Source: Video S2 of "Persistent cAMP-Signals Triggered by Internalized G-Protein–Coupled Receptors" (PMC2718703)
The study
The authors made transgenic mice (CAG-Epac1-camps) that express a fluorescent cAMP sensor in almost all tissues, and used thyroid follicles isolated from them, cultured in 3-D on a thin collagen gel, to study cAMP signalling by the receptor for thyroid-stimulating hormone (TSH).

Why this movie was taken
It is part of the basic description of real-time cAMP recording in intact follicles. One follicle is shown in a single panel; it is stimulated with 100 U/l TSH and then with 10 µM forskolin, which activates adenylyl cyclase directly. The times of the additions are not given and are not marked in the two frames seen. The sensor is a cAMP-binding domain of Epac1 between YFP and CFP; colour shows the YFP/CFP (FRET) ratio, on a printed bar from 0.20 (blue) to 0.80 (red). A lower ratio means more cAMP. Time-lapse fluorescence microscopy with a 63× objective, at 37 °C under continuous superfusion. Frames are 5 s apart; 93 frames, about 7.7 min. No scale bar.

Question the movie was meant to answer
Does the cAMP level in an intact follicle change during exposure to TSH and forskolin, and if so when, where and by how much?

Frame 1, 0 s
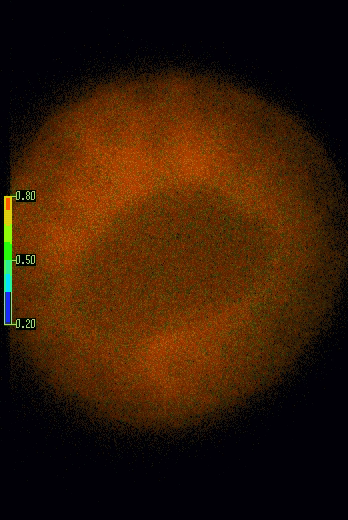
The follicle is at rest, or very nearly so: the sensor ratio lies in the top step of the printed scale across the whole epithelium, so little cAMP is bound to it. Because the scale ends there, the true resting ratio may be higher still. A thyroid follicle is a closed shell of polarised thyrocytes around a lumen of colloid, where thyroglobulin is stored. Here the thyrocytes form the brighter wall, and the dim centre is probably the lumen, which should contain no cytosolic sensor. The weak signal there most likely comes from out-of-focus cells above and below, so its dimness does not mean different cAMP. One frame is too noisy to tell individual cells apart.

From other work, TSH receptors sit on the basolateral membrane, facing the outside of the follicle (PMC8198332), so superfused hormone can reach them directly. They act through Gs on adenylyl cyclase, and the resulting cAMP drives thyroglobulin reuptake, hormone release and, over longer times, gene expression and growth. Phosphodiesterases break cAMP down, so its level reflects synthesis against degradation. When cAMP binds the Epac1 domain, the fluorophores change their relative position and FRET falls.

TSH will test the whole receptor pathway; forskolin, bypassing the receptor, will show whether cyclase and sensor have capacity left. The fairly uniform high ratio gives the baseline, with no clear region of raised cAMP.

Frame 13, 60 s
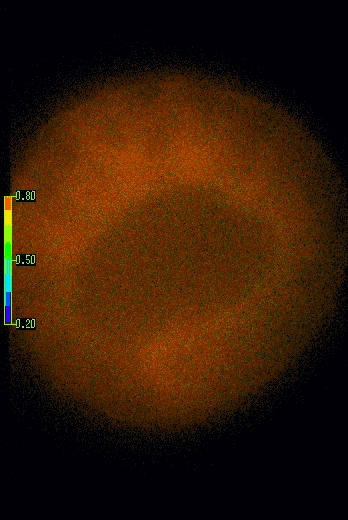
The thyrocytes show no cAMP rise through this first minute: the sensor ratio stays in the top step of the scale all around the follicle wall, with no drift larger than the flicker between frames and no cell or sector departing from the rest. Since cAMP turns over continuously, a flat ratio probably means that basal cyclase activity and phosphodiesterase breakdown are in balance. Small changes could still be missed, because the sensor is near its cAMP-free state and the printed scale cannot show a ratio above its top. The wall's brightness wavers by several percent without a trend and dips at 60 s while the ratio holds, which looks like flicker in the imaging rather than bleaching or a cAMP signal.

Over this minute the follicle also keeps still, so its single layer of thyrocytes becomes visible when the frames are considered together: dim round spots, probably nuclei, sit one per cell between the outer edge and the lumen. The bright patch of wall below the lumen curves around one such nucleus, so it may be a single strongly expressing cell, perhaps with part of a neighbour.

Either TSH has not yet reached the follicle or its receptors have not yet raised cAMP enough to detect; without the addition times, these cannot be told apart. The stable minute does make a useful baseline, against which a later sustained fall in ratio would stand out.

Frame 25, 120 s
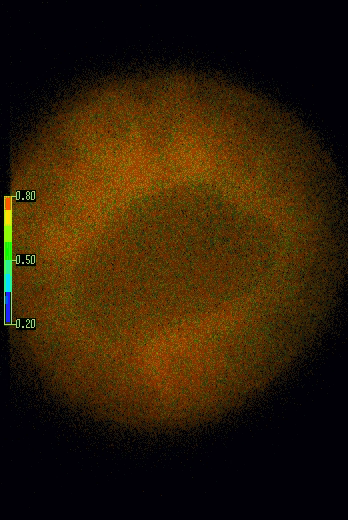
The thyrocytes are beginning to accumulate cAMP. Until about 90 s the sensor ratio stays at its resting level; it then starts to slip at about 100-110 s and is clearly lower at 120 s, though still in the upper part of its range. The fall grows from frame to frame, so it is more than flicker, and bleaching should not set in this abruptly after a flat baseline.

TSH is the probable cause, since it is given first: receptors on the outer, basolateral face would activate Gs and adenylyl cyclase until synthesis outruns phosphodiesterase breakdown. Without the addition time, the lag cannot be divided between hormone delivery and signalling.

The decline appears all around the wall, suggesting that most thyrocytes respond together. It looks slightly weaker in the bright patch of wall below the lumen, but it is too early to call that a real difference. The lumen area shifts too, consistent with out-of-focus thyrocytes contributing its signal.

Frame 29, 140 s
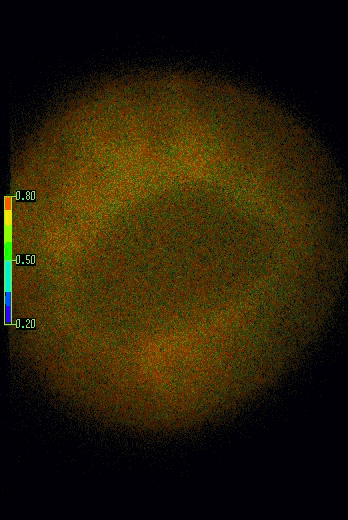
The thyrocytes are in the steepest part of their cAMP rise, with no sign yet of a plateau. The sensor ratio falls about as much over these 20 s as it did up to 120 s, and its decline begins to slow only toward the end. A fall this fast means that cyclase output is well ahead of phosphodiesterase breakdown, most likely under TSH. The ratio's place on the printed scale does not tell how close the sensor is to saturation, because Epac1-camps uses only part of that scale.

The rise involves the whole follicle, but unevenly. The bright patch below the lumen keeps a clearly higher ratio, which strengthens the earlier hint that it lags, and the wall on either side of it is also late: thyrocytes there pass the halfway point about 6-7 s after those above and to the left of the lumen. They may receive hormone later, carry fewer receptors or degrade cAMP faster; the movie cannot separate these. The lag is little more than one frame interval, so it does not establish a wave passing from cell to cell. No reliable difference between the outer and luminal faces of the thyrocytes can be made out, since out-of-focus light would blur one.

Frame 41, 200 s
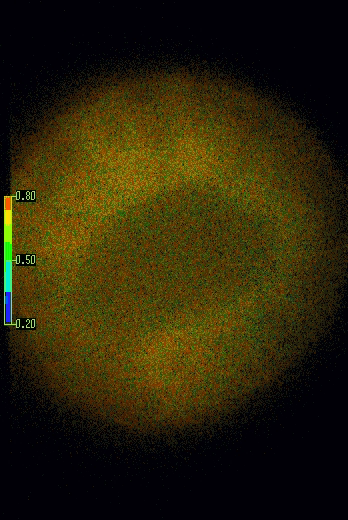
The thyrocytes' cAMP rise is slowing and levels off. The sensor ratio has made about nine tenths of its fall by 155-170 s, creeps a little lower until about 185 s, and then changes no more than the flicker between frames. Probably phosphodiesterase breakdown, which speeds up as cAMP accumulates, has caught up with TSH-driven synthesis. Early receptor desensitisation could also contribute, as could a sensor near its limit, and the movie cannot yet separate these. If forskolin later lowers the ratio further, that would show spare range in both sensor and cyclase.

The bright patch of wall below the lumen also levels off, but at a ratio that stays higher than in the wall above, although the two started equal. Its thyrocytes therefore seem to reach a smaller cAMP response and not merely a later one. They may carry fewer receptors, receive less hormone, perhaps because they face the gel, or degrade cAMP faster. No region returns toward baseline, so the cAMP rise is sustained so far.

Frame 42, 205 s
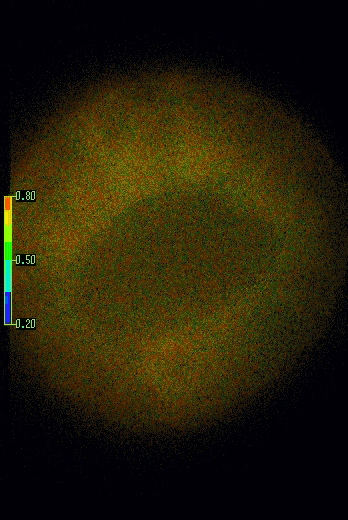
The thyrocytes hold cAMP at about the raised level they had just reached. Over these 5 s the sensor ratio moves no more than the flicker between frames: perhaps slightly lower in the wall above and to the left of the lumen, but too little to count as a renewed rise. The whole follicle dims at once, wall and lumen area alike. cAMP changes are read from the ratio rather than from brightness, so this abrupt, uniform loss is more likely due to imaging or video encoding than to signalling.

The steady ratio still fits a near balance between TSH-driven synthesis and phosphodiesterase breakdown. No sector of the epithelium recovers toward baseline, and none shows the clear further fall expected if forskolin were now recruiting extra cyclase activity. One frame is too short to exclude a slow drift or the very start of such a response.

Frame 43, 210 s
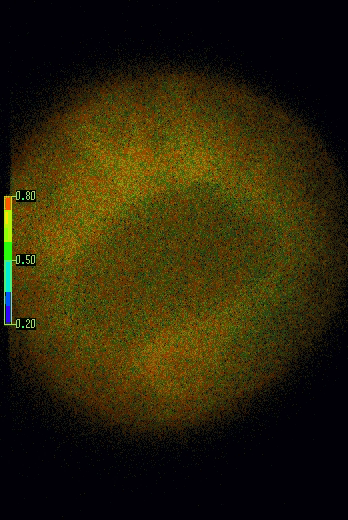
The thyrocytes still hold cAMP near its raised level, with no new response over these 5 s. The small ratio dip suggested at 205 s in the wall above and to the left of the lumen does not develop into a sustained fall, so it was probably noise rather than the start of a forskolin response. The follicle also regains its brightness everywhere. Bleaching would not reverse like this, which supports an imaging or encoding cause for the earlier dimming.

The bright patch of wall below the lumen keeps a higher ratio than the wall above, as it has since the rise, so its cells still appear to respond less. The persistence of the raised level fits TSH-driven synthesis roughly matched by phosphodiesterase breakdown, though a slow drift in either direction would not show in one frame.

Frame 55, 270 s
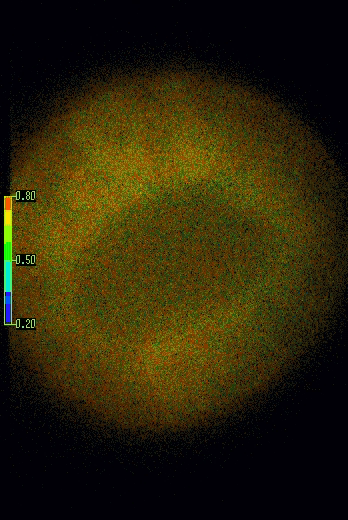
The thyrocytes hold cAMP at its raised level for another minute, so the plateau has now lasted about 100 s. The sensor ratio wavers between frames but shows no steady trend. The bright patch below the lumen still keeps a higher ratio than the wall above. A delay alone should have closed that gap by now, so its cells more likely have a weaker response to TSH.

A plateau this long makes a brief cAMP pulse unlikely. Cyclase must keep working against phosphodiesterase, since without synthesis cAMP would be expected to fall back. TSH-bound receptors are therefore probably still signalling, with no net loss of output that the sensor can detect. In similar follicles under a lower, continuous TSH dose, an initial cAMP rise slowly declined (PMC10666572); no such decline shows here yet. Some desensitisation could still be hidden if breakdown slowed in parallel. Whether TSH is still being superfused is unknown, so this does not show that signalling outlasts the hormone.

No sector shows the further, sustained fall expected from forskolin, so either it has not reached the cells or it has not yet had a detectable effect.

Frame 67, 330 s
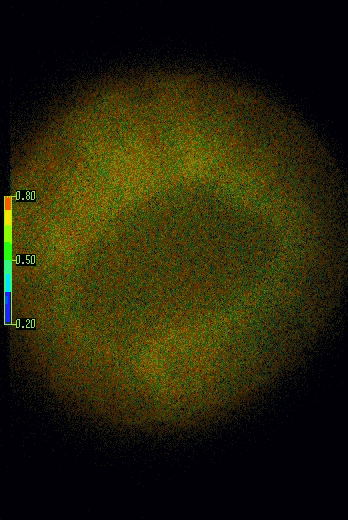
The thyrocytes hold their cAMP plateau until about 315-320 s and then begin a distinct second rise. After nearly two and a half minutes of level signal, the sensor ratio turns down at 320-325 s and drops steeply over two frames. By 330 s it lies well below the plateau in every part of the wall and over the lumen, far beyond the earlier flicker. The follicle does not shift, and an earlier single-frame dimming left the ratio unchanged, so neither movement nor brightness explains the fall.

Forskolin is the likely cause: it would activate adenylyl cyclase directly and push synthesis past phosphodiesterase breakdown again. A late increase in TSH signalling is possible but would hardly be so abrupt after so long a plateau. The second fall shows that the first plateau had left both cyclase capacity and sensor range unused, so the halt there was not simply a saturated sensor.

The onset is nearly simultaneous around the follicle, with no visible wave. The bright patch below the lumen is again a few seconds behind the rest at 325-330 s.

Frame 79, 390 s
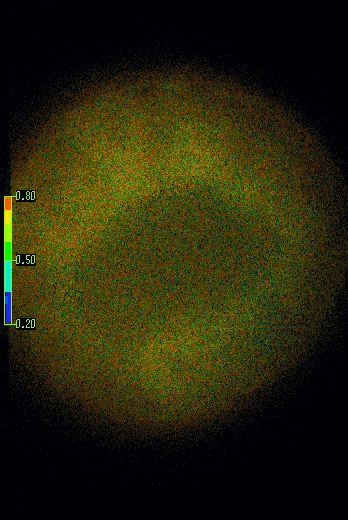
The thyrocytes complete their second cAMP rise and settle at a new, higher level. The sensor ratio reaches its new low by about 335-340 s in most of the wall and by about 350 s in the bright patch below the lumen, then stays there through 390 s with only flicker. On the printed colours this step is about a third as large as the first, and since the resting ratio was clipped at the top of the scale, its true share is probably smaller. Most of the climb also takes only 10-15 s, against about a minute for the first.

A faster, further rise fits forskolin acting directly on adenylyl cyclase, without the receptor and G protein steps. Without the addition time, this stays an inference. The new plateau may again be synthesis matched by phosphodiesterase breakdown, or the sensor near its limit; purified Epac1-camps saturates at about 10 µM cAMP (PMC7450941).

The bright patch gains most. Its ratio was higher than in the wall above throughout the first plateau, but by 350-390 s the gap has closed or slightly reversed. Its cyclase and sensor therefore work as well as elsewhere, so its weaker first response probably arose at the receptor or from poorer access of TSH.

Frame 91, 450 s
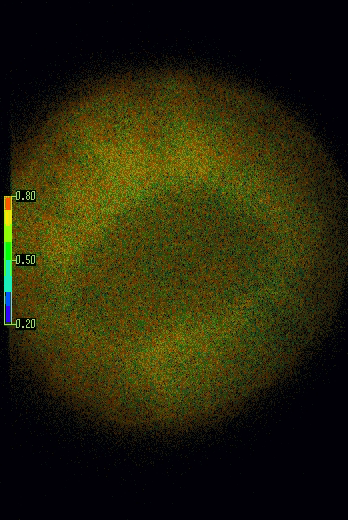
The thyrocytes keep cAMP at the second, higher level, with no return toward the first plateau or toward baseline. The sensor ratio wavers between frames: the wall to the left of the lumen looks slightly higher at about 420 s and lower at 430 s, and such swings in single regions are flicker. Averaged over the wall, the ratio drifts down very slightly at most, too little to count as a further response.

Cyclase driven by forskolin, probably with TSH receptors still contributing, is now either balanced by phosphodiesterase breakdown or raising cAMP beyond what the sensor can report. A flat ratio does not separate these, because Epac1-camps can near its limit well above the bottom of the printed scale. The bright patch below the lumen stays level with or slightly below the wall above in ratio, so its full response to the second stimulus lasts.

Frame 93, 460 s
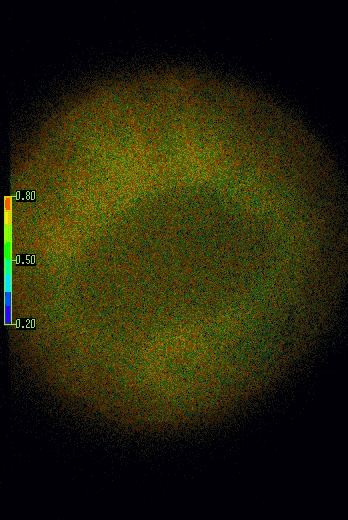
The thyrocytes end the recording with cAMP still at its second, higher level. Over these last 10 s the sensor ratio slips slightly in the wall above the lumen and edges up in the wall to its left, opposite changes no larger than earlier flicker, so nothing new happens.

Over the whole movie, the follicle makes two clear responses. cAMP starts to rise at about 100 s, levels off by about 170-185 s and holds until about 315-320 s; it then rises again within 10-15 s and stays at the higher level to the end. The whole epithelium takes part both times. This fits TSH receptors on most thyrocytes keeping cyclase active against phosphodiesterase breakdown, and forskolin then recruiting the cyclase capacity that TSH had left unused.

The bright patch below the lumen responds later and less in the first step but fully in the second, which points to its receptors or its access to TSH rather than to its cyclase. The addition times are missing, so assigning the steps to TSH and forskolin rests on their order.

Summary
A thyroid follicle is a closed epithelium of thyrocytes around stored colloid. From other work, TSH receptors on its outer, basolateral face (PMC8198332) activate Gs and adenylyl cyclase, phosphodiesterases degrade the resulting cAMP, and the balance controls hormone release. Here the thyrocytes show no cAMP rise until about 95 s, with the Epac1-camps ratio in the top step of its scale. cAMP starts to rise at about 100 s, climbs fastest around 125 s and levels off by about 170-185 s. It holds until about 315-320 s, then makes a second, smaller and faster rise that is nearly complete by 335-340 s and lasts to 460 s. TSH is the probable cause of the first step and forskolin of the second. The second step shows that the first plateau was not a saturated sensor or exhausted cyclase; the last plateau could be either, or a balance of synthesis and breakdown. The lumen's similar change most likely comes from out-of-focus thyrocytes.

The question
The movie answers this largely. cAMP rises twice: compare 60, 270 and 390 s. The first rise begins at about 100 s, is half complete at 122-131 s and is sustained; the second begins at 320-325 s and is half complete at about 324-328 s. Both involve the whole epithelium. The resting ratio is clipped at the top of the scale, at roughly 0.8 or more; it falls to about 0.72 on the first plateau and about 0.69 on the second. These are rough estimates from noisy colour and cannot be converted to cAMP concentrations. On the displayed colours the second step is about a third of the first in most of the wall, and probably less in reality. Because the addition times are missing, neither lag is known, and assigning the steps to TSH and forskolin rests on their order. In related work on thyroid cells from these mice, forskolin also lowered FRET beyond the TSH response (PMC5585343).

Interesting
1. The bright patch below the lumen, perhaps a single strongly expressing thyrocyte, reaches a smaller first plateau than the wall above but equals it after the second step. Cyclase and sensor are therefore intact there, and the deficit probably lies in receptor number or TSH access, perhaps because the cell faces the gel. The difference is quite certain, its cause unknown. Reversing the flow, applying labelled TSH, or giving another Gs-coupled agonist would separate delivery from receptor number.

2. The first plateau holds for over two minutes without visible decline, although in similar follicles a continuous, tenfold lower TSH dose gave a slowly declining response (PMC10666572). Receptors may keep signalling here because of the higher dose, or the recording may be too short to show decline. The persistence is quite certain, its mechanism is not. Comparing doses over longer recordings, washing out TSH and blocking receptor internalisation would test it.

3. The wall below the lumen rises about 6-7 s later than the wall above in the first step, but only about 2-4 s later in the second. This could reflect slower delivery on that side, with an added delay in receptor signalling; any cAMP exchange through gap junctions is too slow or weak to hide it. The first lag is moderately certain, the second close to the measurement error. Faster imaging with a dye in the superfusate, with and without a gap-junction blocker, would distinguish these.

